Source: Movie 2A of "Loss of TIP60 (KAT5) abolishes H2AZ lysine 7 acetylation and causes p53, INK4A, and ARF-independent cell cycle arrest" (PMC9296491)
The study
The authors delete TIP60 in mouse embryonic fibroblasts and human HEK293 and U2OS cells, using inducible Cre or doxycycline-inducible CRISPR/Cas9, and examine proliferation, survival, histone acetylation and gene expression.

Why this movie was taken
It is the untreated control for a matching movie of cells given doxycycline for 3 days to delete TIP60. The cells are human U2OS osteosarcoma cells carrying the inducible system; without doxycycline they express Cas9 only. 3D confocal time-lapse (Leica SP8), one panel, overlay of brightfield, GFP (green; GFP marks the sgRNA construct) and the DNA dye SiR-DNA (apparently the red; colours are not specified, and Cas9 is also mCherry-tagged). Stills in the paper are maximum projections; the movie probably is too. One frame per 5 min; printed clock 0 to 1270 min (the supplement says 20 h, the methods 24 h). Scale bar 40 µm.

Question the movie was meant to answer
How do the cells and their DNA behave over time, including during any division, when TIP60 has not been deleted?

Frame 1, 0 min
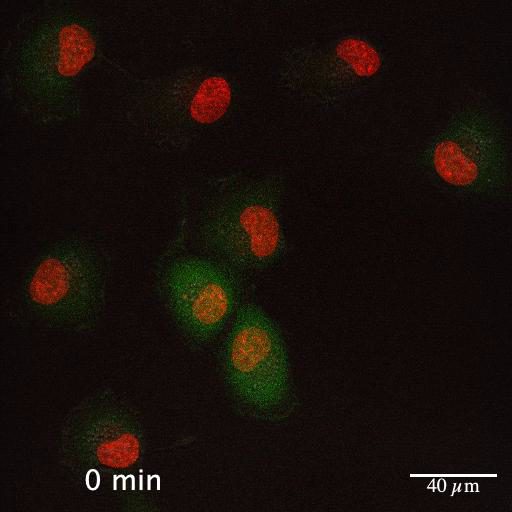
These are human U2OS osteosarcoma cells that still have TIP60, the acetyltransferase that in other work modifies histones H4 and H2A variants and supports transcription and DNA repair. The cells carry a TIP60 guide RNA construct marked by GFP, but without doxycycline the gene should stay intact. The movie therefore sets the baseline: cycling cells should replicate their DNA, condense it into chromosomes, segregate it and rebuild two nuclei. U2OS cells typically take about a day per cycle, so over 20 h many, but not all, should divide. The matching movie asks what fails once TIP60 is lost.

At the start, all nine clearly visible cells are in interphase. Each has one smooth-edged nucleus with DNA spread in a fine mottled texture, and none shows condensed chromosomes or a rounded mitotic body. The cells are flat, spread and sparse, so they have room to migrate and divide. Several nuclei sit off-centre and are indented toward grainy cytoplasm, probably the centrosome and Golgi region. GFP varies widely between cells, probably reflecting construct expression; the two brightest are neighbours, possibly sisters. One of them has a small speck beside its nucleus, which could be a micronucleus or a dye- or mCherry-containing vesicle. DNA staining alone cannot separate G1, S and G2 here.

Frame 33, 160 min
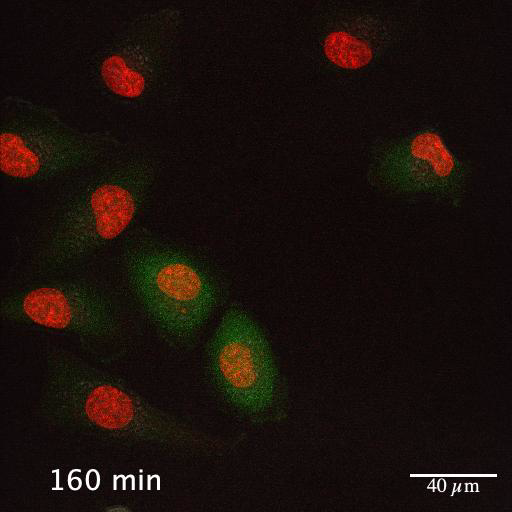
The cells followed in view spend this interval in interphase, crawling: every nucleus stays single and smooth-edged with mottled, uncondensed chromatin. The possible exception is a cell at the lower edge. Still spread at 125 min, it shows only a rounded, bright margin from about 130 to 160 min. Its DNA is out of view, so it may be in mitosis, but rounding alone can't show that. With nine cells on a roughly one-day cycle, only about one division would be expected in 160 min.

Migration is individual and variable, so it isn't stage drift. The cell above the bright pair extends a broad lamellipodium and its nucleus travels about 70 µm, while the pair moves much less. Another cell heads one way, then doubles back. The rightmost cell reverses its layout, its cytoplasm shifting to the other side of the nucleus, probably as its front-rear polarity resets. The original upper-left cell leaves, and a different one enters behind a ruffled leading edge.

Nuclei bend and indent as cells turn, probably under cytoskeletal forces, so irregular outlines alone are not damage here. The bright pair keeps its strong GFP, and a cytoplasmic speck is still present in the upper cell, its identity unresolved.

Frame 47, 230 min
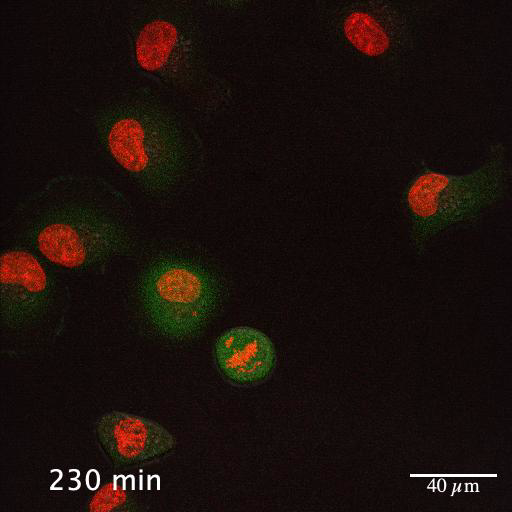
The TIP60-positive cells followed in view now start dividing. The lower bright-GFP cell, still flat and in interphase at 195 min, draws in its edges around coarsened chromatin by 205 min, has condensed, spiky chromosomes by 210 and is a sphere by 220. In other cells this rounding comes from cortical actomyosin tension and osmotic pressure as adhesions disassemble. By 230 min it is in late prometaphase: most chromosomes form a slanted band, with several unaligned on both sides. The smooth nuclear outline is gone, so the envelope has probably broken down, letting spindle microtubules capture the chromosomes. Stragglers are normal this early; whether they join the plate is the test.

A second cell, lower down, appears to be in late prophase: between 225 and 230 min it retracts its long processes and its chromatin coarsens into thick clumps. The cell whose rounded margin showed at the lower edge spreads again by 165 min, and a small, smooth nucleus appears there by 185, so it probably divided out of view. The upper bright cell stays in interphase with its speck, so the pair is not synchronised, though they could still be sisters. The other cells keep crawling, two sliding past each other, their chromatin uncondensed.

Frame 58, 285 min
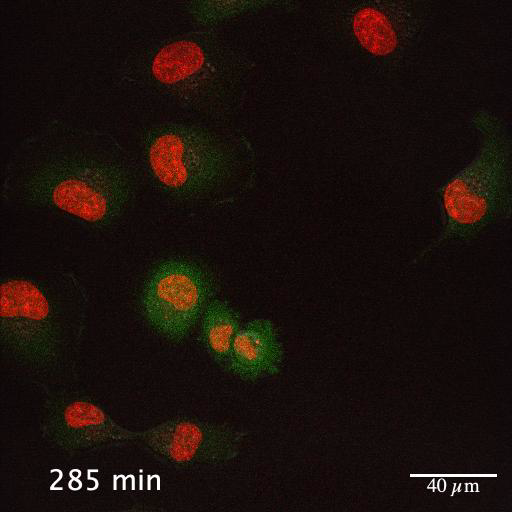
Both mitotic cells split their DNA into two nuclei, but the bright one does so with some DNA left off the plate. The lower cell overtakes it: its chromosomes reach a plate by 245 min, separate at 250 and are followed by a furrow at 255. A faint strand links the separating sets at 250 but is gone by 260. Its daughters respread and crawl apart, joined by a thin cytoplasmic bridge that probably awaits abscission.

The bright cell keeps two small bodies on one side of its swinging plate at 245 and 250 min, and one is still off it at 255, just before anaphase and furrowing at 260. A body of that size then sits on the outer side of one separated set, and beside that daughter's small, smooth nucleus at 285. An unaligned chromosome or fragment that missed the main mass fits best, and would make this speck a micronucleus candidate; a stained vesicle remains possible, since the body blurs briefly at 270. The long delay fits a spindle checkpoint waiting for kinetochores to attach, though this is inferred. In cancer cells, misaligned chromosomes can satisfy that checkpoint, missegregate without lagging and form micronuclei [PMC10082326].

The upper bright cell remains in interphase, its margin drawn in, as the others migrate.

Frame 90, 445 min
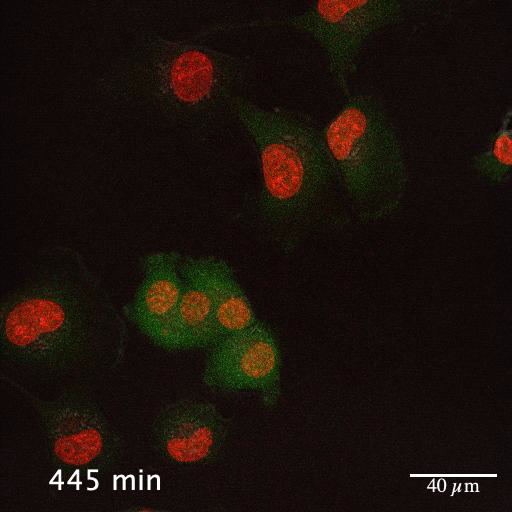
The upper bright-GFP cell now completes its own division, so the drawn-in margin at 285 min was probably the start of mitotic rounding, and the bright pair divides only about an hour apart, which fits sisters. Its chromosomes are condensed by 290 min and form a broad, spiky disc at 300 to 315, probably a plate seen face-on. Two daughters exist by 325. One flattens promptly; the other, at first out of focus, lies over its neighbours as a round cell, its nucleus visible from 340. A spindle tilted out of the substrate plane would explain both the face-on plate and the stacked sister, which flattens only by 420, probably delayed for lack of free substrate. All four bright daughters end with enlarged, smooth, round nuclei, as expected when chromatin decondenses and nuclear import resumes.

The speck left by the earlier bright division stays beside its nucleus until 335 min and is then lost, by merging or by leaving focus. Separately, from about 385 min, a leftmost daughter carries a faint speck about 8 µm from its nucleus.

The rightmost cell rounds up by 390 min, shows condensed chromosomes from 395, furrows by 435 and has a small, smooth nucleus at 445, its sister mostly out of view.

The lower daughters' bridge thins and disappears, suggesting abscission. Undivided cells keep migrating, one nucleus by roughly 90 µm.

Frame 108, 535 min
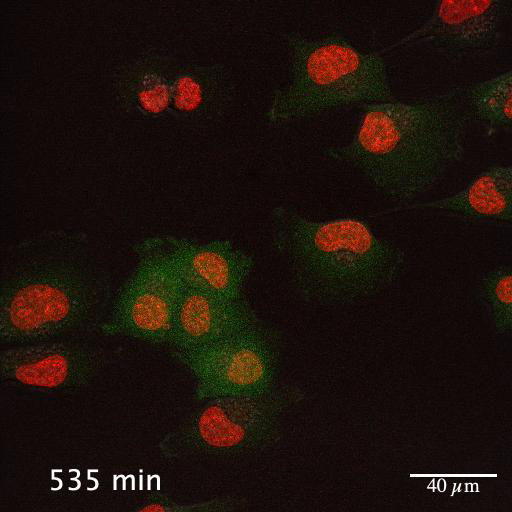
The TIP60-positive cells keep dividing at their own times: the faint-GFP cell at upper left now completes mitosis, the fourth division followed fully in view. Its nucleus is still intact at 490 min, somewhat shrunken and probably in prophase. By 505 min the cell is a sphere with its chromosomes gathered into a ragged band, and by 520 two compact chromosome sets lie in furrowed daughters with no visible bridge or straggler. Such a quick passage suggests prompt kinetochore attachment and checkpoint release. By 535 min the daughters are flattening, and their rounded, less compact nuclei suggest envelopes are reforming.

The division at the right edge looks less clean. The cell above the new daughter, joined to it by a tapering cytoplasmic bridge at 485 to 505 min, is very probably its sister, and it carries a small, bright stained body separate from its partly cropped main nucleus from about 455 to 535 min. That fits a micronucleus from chromosomes left out of the main set, though the separation itself was out of view and a vesicle isn't excluded.

The four bright daughters stay clustered in interphase; their nuclei become more oval as the cells spread. The leftmost daughter's speck lies about 8 µm from the nucleus until 475 min, then meets its edge by about 505. Neighbours migrate freely, one leading with a broad lamellipodium, its grainy zone ahead of its kidney-shaped nucleus.

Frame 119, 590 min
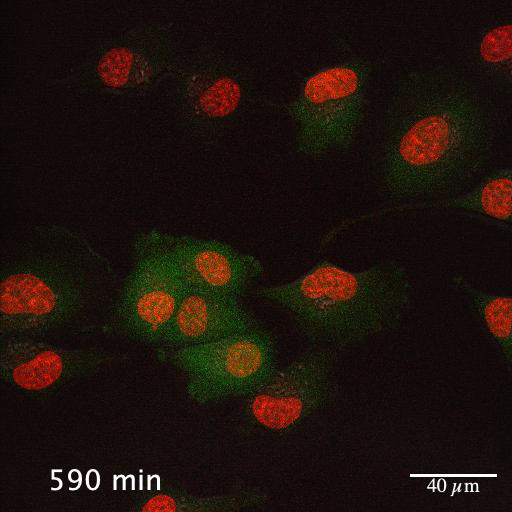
The newest daughters now complete their return to interphase and disperse, so this TIP60-positive division yields two motile cells. Their nuclei enlarge from compact bodies to smooth ovals with fine mottling, as expected when chromatin decondenses and nuclear import resumes, and they move from about 16 to 50 µm apart. A thin cytoplasmic link still joins them around 570 to 580 min but is hard to trace by 590, so abscission is possible but not shown. Their grainy cytoplasm faces the sister; in other cells centrosomes can move toward the bridge before abscission, which may explain this.

No other cell enters mitosis. The kidney-nucleus cell draws in by 560 min, its nucleus briefly angular, then respreads along a new axis with a thin tail toward the bright cluster, probably repolarising. The bright daughters remain clustered, one keeping its speck. The right-edge cell leaves view with a small DNA-stained body beside its main nucleus, possibly a micronucleus, so even controls may not be flawless.

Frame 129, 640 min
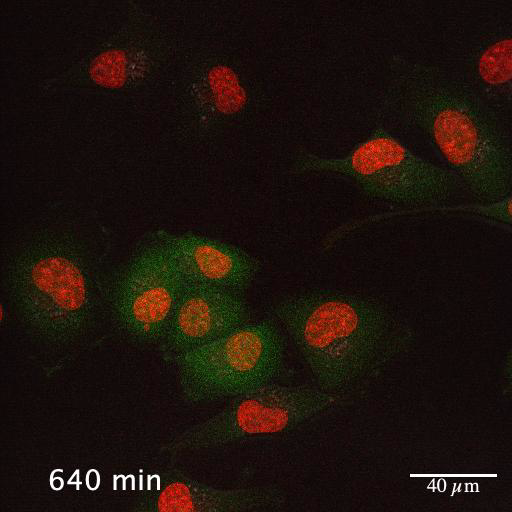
The TIP60-positive cells spend this interval in interphase, migrating and reshaping, with no chromatin condensation or rounding. The upper-middle cell repolarises: its lobe first swings toward the lower left, but from about 615 min a new front spreads in the opposite direction while the old lobe narrows into a tail. Its kidney-shaped nucleus travels about 40 µm in all. As it approaches, its neighbour narrows and moves aside, possibly through contact inhibition of locomotion. The cell leaving at the right keeps a long trailing process whose tip stays put, so rear adhesions probably release slowly.

The kidney-nucleus cell withdraws its thin tail and spreads broadly beside the bright cluster. The newest daughters are now about 55 µm apart with no traceable link, making abscission likelier but still unproven; one nucleus gains a waist, probably from mechanical bending.

The bright daughters remain clustered. One's speck stays pressed against its nucleus and looks like a bud, but a speck in this cell lay about 8 µm away earlier, so if it is the same body it is a separate one in contact, a micronucleus or a vesicle, without visible harm.

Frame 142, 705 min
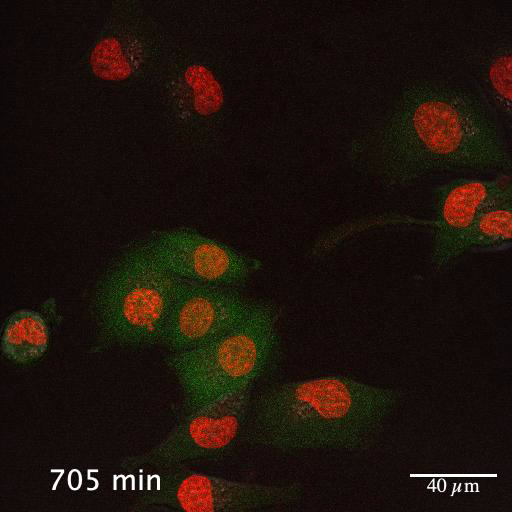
A fifth TIP60-positive cell, to the left of the bright cluster, now probably enters mitosis. Its kidney-shaped nucleus becomes more compact by 685 min, and its cytoplasm narrows by 695. By 705 the cell is a sphere about 20 µm wide with coarse, notched chromatin and a retraction remnant beside it. That speed fits adhesion release and cortical contraction, with chromosomes in late prophase or prometaphase. Dying cells also round up, but there is no obvious blebbing or DNA fragmentation; chromosome alignment would settle it.

The upper-middle cell withdraws its tail by about 660 min and moves roughly 45 µm to contact the right-edge cell, which partly returns to view. The long process's tip still hardly moves, so its adhesion is persistent. The kidney-nucleus cell leaves the bright cluster, its grainy zone nestled in its nuclear notch.

The newest daughters drift closer again with no visible link. The bright daughters stay in interphase, the speck still at one nucleus's edge.

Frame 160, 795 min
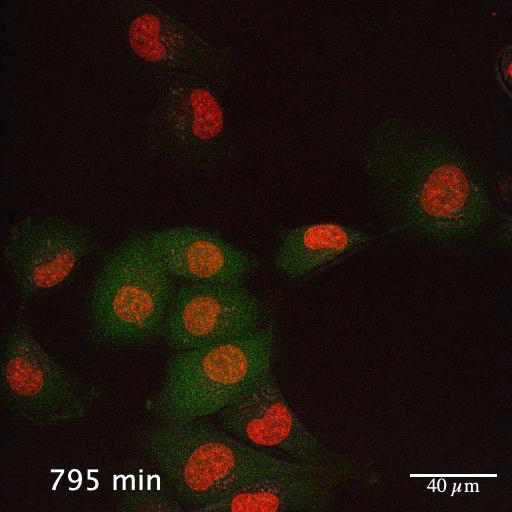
The rounded cell left of the bright cluster was indeed mitotic, not dying, making this the fifth TIP60-positive division followed in view. At 720 min its chromosomes form a ragged plate with some material off it. By 735 they have separated into two sets, probably after the remaining kinetochores attached and separase cut cohesin. Two compact daughters are present at 750 and respread by 765. A thin cytoplasmic bridge joins them at 775; by 795 their nuclei are smooth, mottled and about 50 µm apart, and only a faint thread may remain, so abscission is uncertain. At the upper right edge another cell draws in by about 780 min and shows a rounded margin with bright DNA at 790 to 795, possibly a mitosis mostly out of view.

I read the long process at the right as a trailing tail with slow-releasing adhesions, but it now acts as a front: its owner's nucleus travels about 80 µm toward the anchored tip, which broadens and advances while a thin tail forms behind. Contact with neighbours may have triggered this reversal.

The kidney-nucleus cell crawls about 60 µm beneath the cluster. The bright daughters stay in interphase; the leftmost one's speck still touches or nearly touches its nucleus.

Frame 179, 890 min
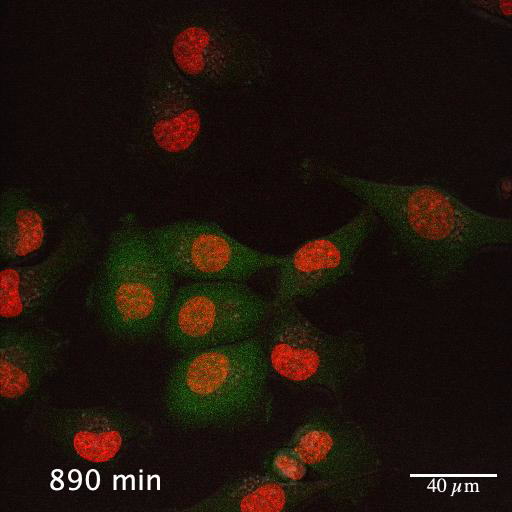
A sixth TIP60-positive cell, just below the bright cluster, now divides. Still flat at 825 min, it contracts around coarse chromatin at 830, and by 840 it is a sphere with spiky, condensed chromosomes. At 860 min two chromosome masses flank a gap, with thin strands between them. This is most likely early anaphase with arms still trailing, because by 865 two round cell bodies lie side by side along that same axis, one out of focus. The daughters then swing round: at 875 min one compact nucleus sits above its round sister, and by 890 both have nuclei with no visible strand between them. One daughter is already flattening while the other stays round against a neighbour, perhaps for lack of free substrate.

The cell at the upper right edge shows compact DNA at 805 min and has flattened around a smooth, mottled nucleus by 820, so it probably finished a division mostly out of view.

The cell on the right repolarises, drawing its broad sheet into a long process. The kidney-nucleus cell turns back up beside the cluster, its grainy zone leading. The fifth division's daughters have another cell between them and no traceable thread, making abscission likelier. The bright daughters stay in interphase, one with its speck against the nucleus.

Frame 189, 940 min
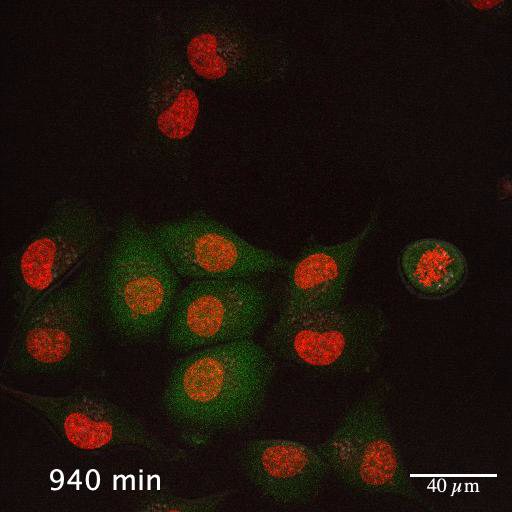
A seventh TIP60-positive cell, the right-hand one that had been repolarising, enters mitosis. Its long process collapses to a thin retraction fibre by 900 min, and its body contracts by 930 around still-mottled chromatin. By 940 it is a sphere about 30 µm wide. Its chromosomes form a spiky cluster rather than a plate, most likely prometaphase, when kinetochores are still capturing microtubules. The process withdrawal I called repolarisation may partly have been early adhesion loss before mitosis.

The sixth division succeeds: the rounded daughter is already flattening at 900 min, so a shortage of free substrate delayed it little, if at all. Both daughters spread, their nuclei enlarging to smooth, mottled ovals about 43 µm apart. No DNA strand joins them, so the strands at 860 min left no visible defect; abscission is unresolved because the cell margins still touch.

Cells migrate in from the left, one behind a ruffled lamellipodium. The leftmost bright daughter keeps its speck close against the nucleus and remains well spread.

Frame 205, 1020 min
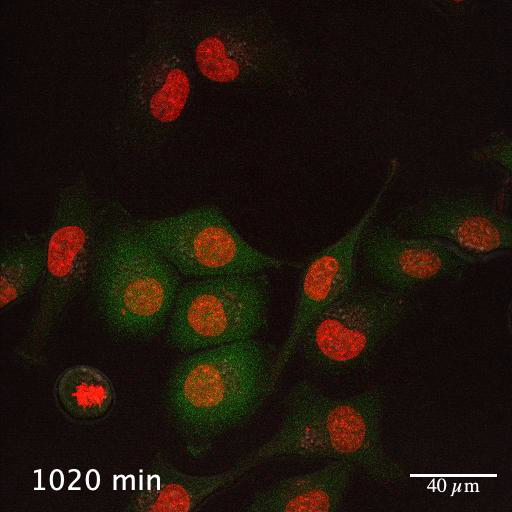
The seventh TIP60-positive division is completed: a body still off the spiky mass at 945 min is no longer separate by 950, a plate forms by 955 and is tighter at 965, and at 970 two chromosome sets part across it while a furrow begins. Two compact daughters follow by 980. About 30 min from rounded prometaphase to anaphase suggests prompt checkpoint release once alignment was reached. The daughters respread by 995, and their nuclei become smooth, mottled ovals about 30 µm apart.

An eighth cell, at lower left, enters mitosis. Still spread at 995 min with a notched nucleus, it narrows by 1005, and by 1020 it is a sphere with chromosomes in a thick, ragged band, probably late prometaphase or early metaphase.

The leftmost bright daughter's speck again sits clear of the nucleus from about 985 min, by 2 to 3 µm, so a separate body fits better than a bud; a micronucleus is likelier than a bleb, and a vesicle remains possible. A sixth-division daughter also has a small stained speck in its grainy zone, either a vesicle or DNA.

The cell right of the cluster stretches to roughly 110 µm and its nucleus narrows along the same axis, probably under cytoskeletal tension.

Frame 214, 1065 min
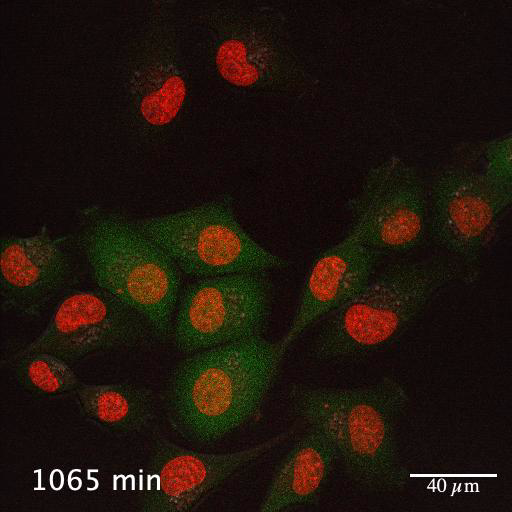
The eighth TIP60-positive division followed in view succeeds, with a clean split. The lower-left cell's thick band tightens into a thin plate by 1030 min. By 1035 two chromosome sets lie about 16 µm apart with the furrow already forming, and by 1040 there are two round daughters. Such abrupt separation fits separase cutting cohesin on all chromosomes at once, then spindle elongation. No strand or straggler is visible between the sets. From 1050 to 1065 min the nuclei round out and the daughters respread to about 34 µm apart, still joined by a thin bridge, so abscission is pending. At the right edge a small, rounded GFP-positive cell with compact DNA shows briefly at 1050 to 1060 min; it may be a late mitotic daughter, but it is too cropped to tell that from a dying cell.

The neighbour above the new daughters migrates about 30 µm toward them, its nucleus turning and its grainy zone swinging beneath it, probably as it repolarises.

The leftmost bright daughter becomes angular, but its speck stays separate from the nucleus, still favouring a micronucleus over a bleb. The stained speck in the sixth-division daughter now appears well away from its nucleus; if it is the same one, a vesicle is likelier.

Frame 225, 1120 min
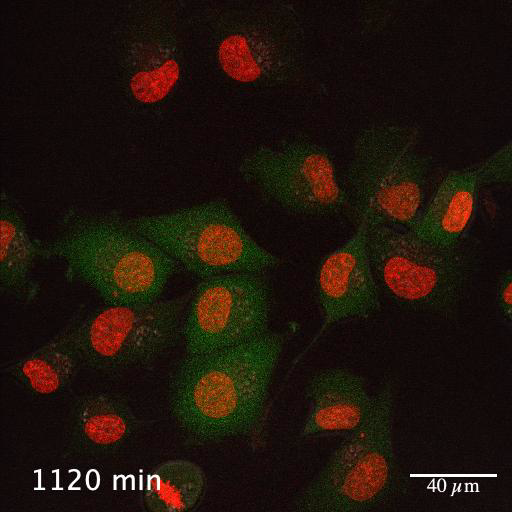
A ninth TIP60-positive cell, below the bright cluster, enters mitosis. Its long process is still extended at 1100 min, yet by 1110 the cell is a sphere with spiky condensed chromosomes, and by 1120 they form a slanted, ragged plate in late prometaphase or metaphase. Adhesion release and cortical contraction therefore take about 10 min; segregation is still to come.

On the right, a GFP-positive cell crawls in about 30 µm, probably pressing on a seventh-division daughter. That daughter's nucleus narrows at 1110 min and is rounder by 1120 as the cell moves aside, suggesting elastic, reversible deformation. Its probable sister migrates away and its nucleus gains a waist, again most likely mechanical. The stretched cell beside the cluster shortens its tail to a thin fibre.

The eighth division's daughters are about 38 µm apart with no traceable bridge, so abscission is likelier. The leftmost bright daughter's speck still lies beside its nucleus.

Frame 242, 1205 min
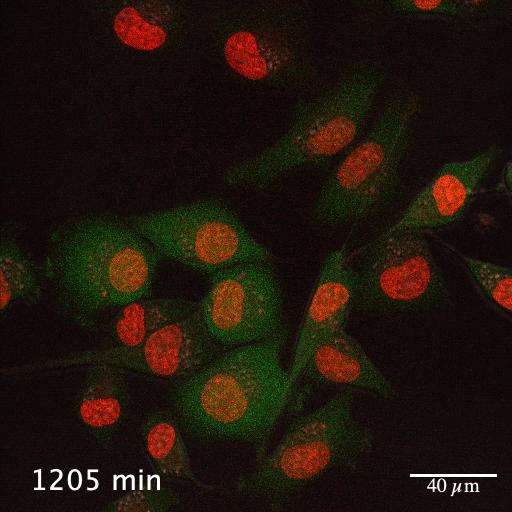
The ninth TIP60-positive division succeeds: by 1135 min the slanted plate has become two compact chromosome sets about 20 µm apart, separated across the plate axis, with no strand visible between them. By 1150 to 1160 min the daughters' nuclei are decondensing and the cells are respreading. By 1205 the upper daughter has a smooth, mottled nucleus and thin processes; its sister is mostly out of view, so I can't judge abscission.

The two seventh-division daughters slide past each other and end up elongated side by side, probably through contact guidance. The waisted nucleus is oval again by 1135 min, supporting reversible mechanical bending. One eighth-division daughter crawls about 48 µm up beside the bright cluster, its nucleus narrowing and indenting as it wedges between neighbours. Its sister hardly moves, and no bridge links them, so abscission is likelier.

The bright daughters stay in interphase, the speck still beside the leftmost nucleus. At the right edge, a cell shows a rounded margin, possibly entering mitosis, but its DNA is cropped.

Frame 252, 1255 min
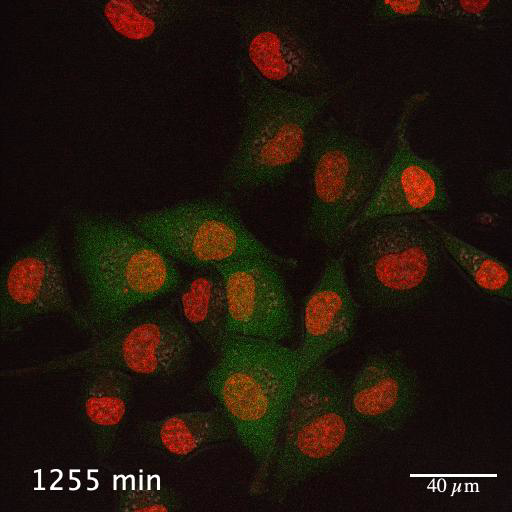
The TIP60-positive cells spend this interval in interphase: all nuclei fully in view stay mottled and uncondensed, and none of those cells rounds up. The four bright daughters are now about 15 to 17 h past their mitoses without re-entering one, consistent with a roughly one-day cycle.

Movement dominates. The eighth-division daughter wedged beside the cluster crawls another 33 µm or so into the gap between the bright cells. Its nucleus develops a waist but stays in one piece, probably squeezed by its neighbours. As a cell enters from the left, the leftmost bright daughter withdraws its facing edge and then respreads as a triangle, which fits contact inhibition of locomotion; its speck remains. The probable seventh-division daughters lose their elongated, side-by-side shape and broaden as they part, so their alignment was temporary.

The margin I flagged at the right edge is already flatter by 1215 min and shows no condensed DNA, so mitosis there now looks unlikely.

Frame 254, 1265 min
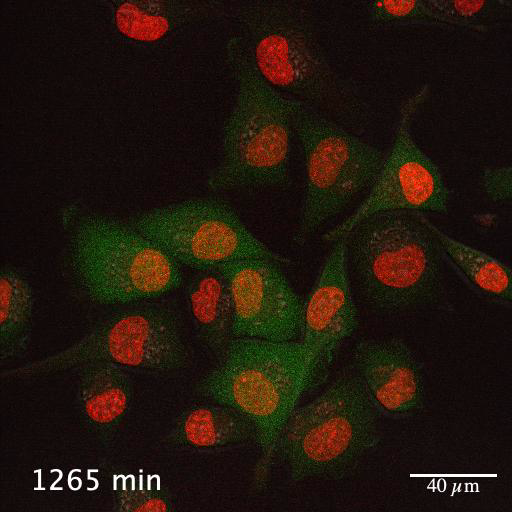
The TIP60-positive cells remain in interphase, with no rounding or chromosome condensation, and keep rearranging by migration. The cell that had entered from the left now backs away, its nucleus moving about 12 µm out of view and its grainy zone trailing. The leftmost bright daughter withdraws its lower corner but keeps a small tip facing outward. Mutual retreat after near-contact strengthens the case for contact inhibition of locomotion. The two upper-middle cells also part, opening a gap. The wedged nucleus keeps its waist but stays whole.

The bright daughter's speck fades beside its nucleus, perhaps by leaving the focal plane, so its identity stays open. A bright, compact stained body lies beside a nucleus at the upper right edge, possibly a micronucleus or vesicle.

As the movie nears its end, nine divisions followed in view have each produced two separate nuclei, with no visible death. This baseline is robust segregation, but not necessarily flawless nuclei.

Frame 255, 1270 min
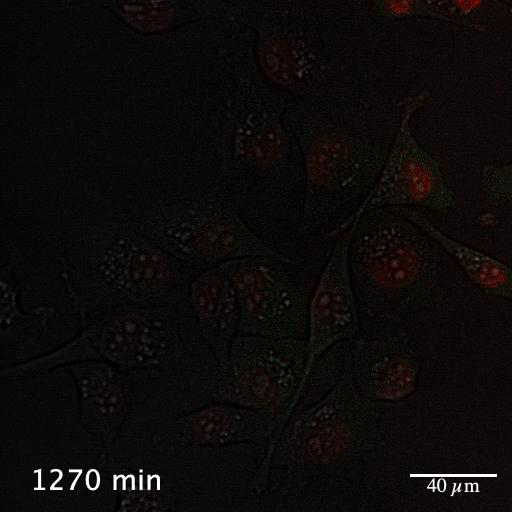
The TIP60-positive cells almost certainly remain in interphase and have not lost their DNA. SiR-DNA and GFP dim together in nearly every cell within 5 min, least toward the upper right, while cell positions and outlines hold. That pattern suggests an incomplete or out-of-focus final stack over a tilted layer, so the loss says nothing about chromatin or expression.

The transmitted light now shows round bodies inside many nuclei, including those of the bright daughters; these are probably nucleoli, which in other work disassemble in mitosis and re-form afterwards, fitting completed nuclear rebuilding. The grainy zone I called centrosome-Golgi resolves into discrete refractile granules, more likely lysosomes, endosomes or lipid droplets, which often gather there. Fine fibres at the leftmost bright daughter's outer tip fit a retracted edge still anchored.

No cell rounds up or fragments. The specks can't be judged here, so the conclusion stands: nine complete segregations followed in view, no visible death, and possible micronuclei unresolved.

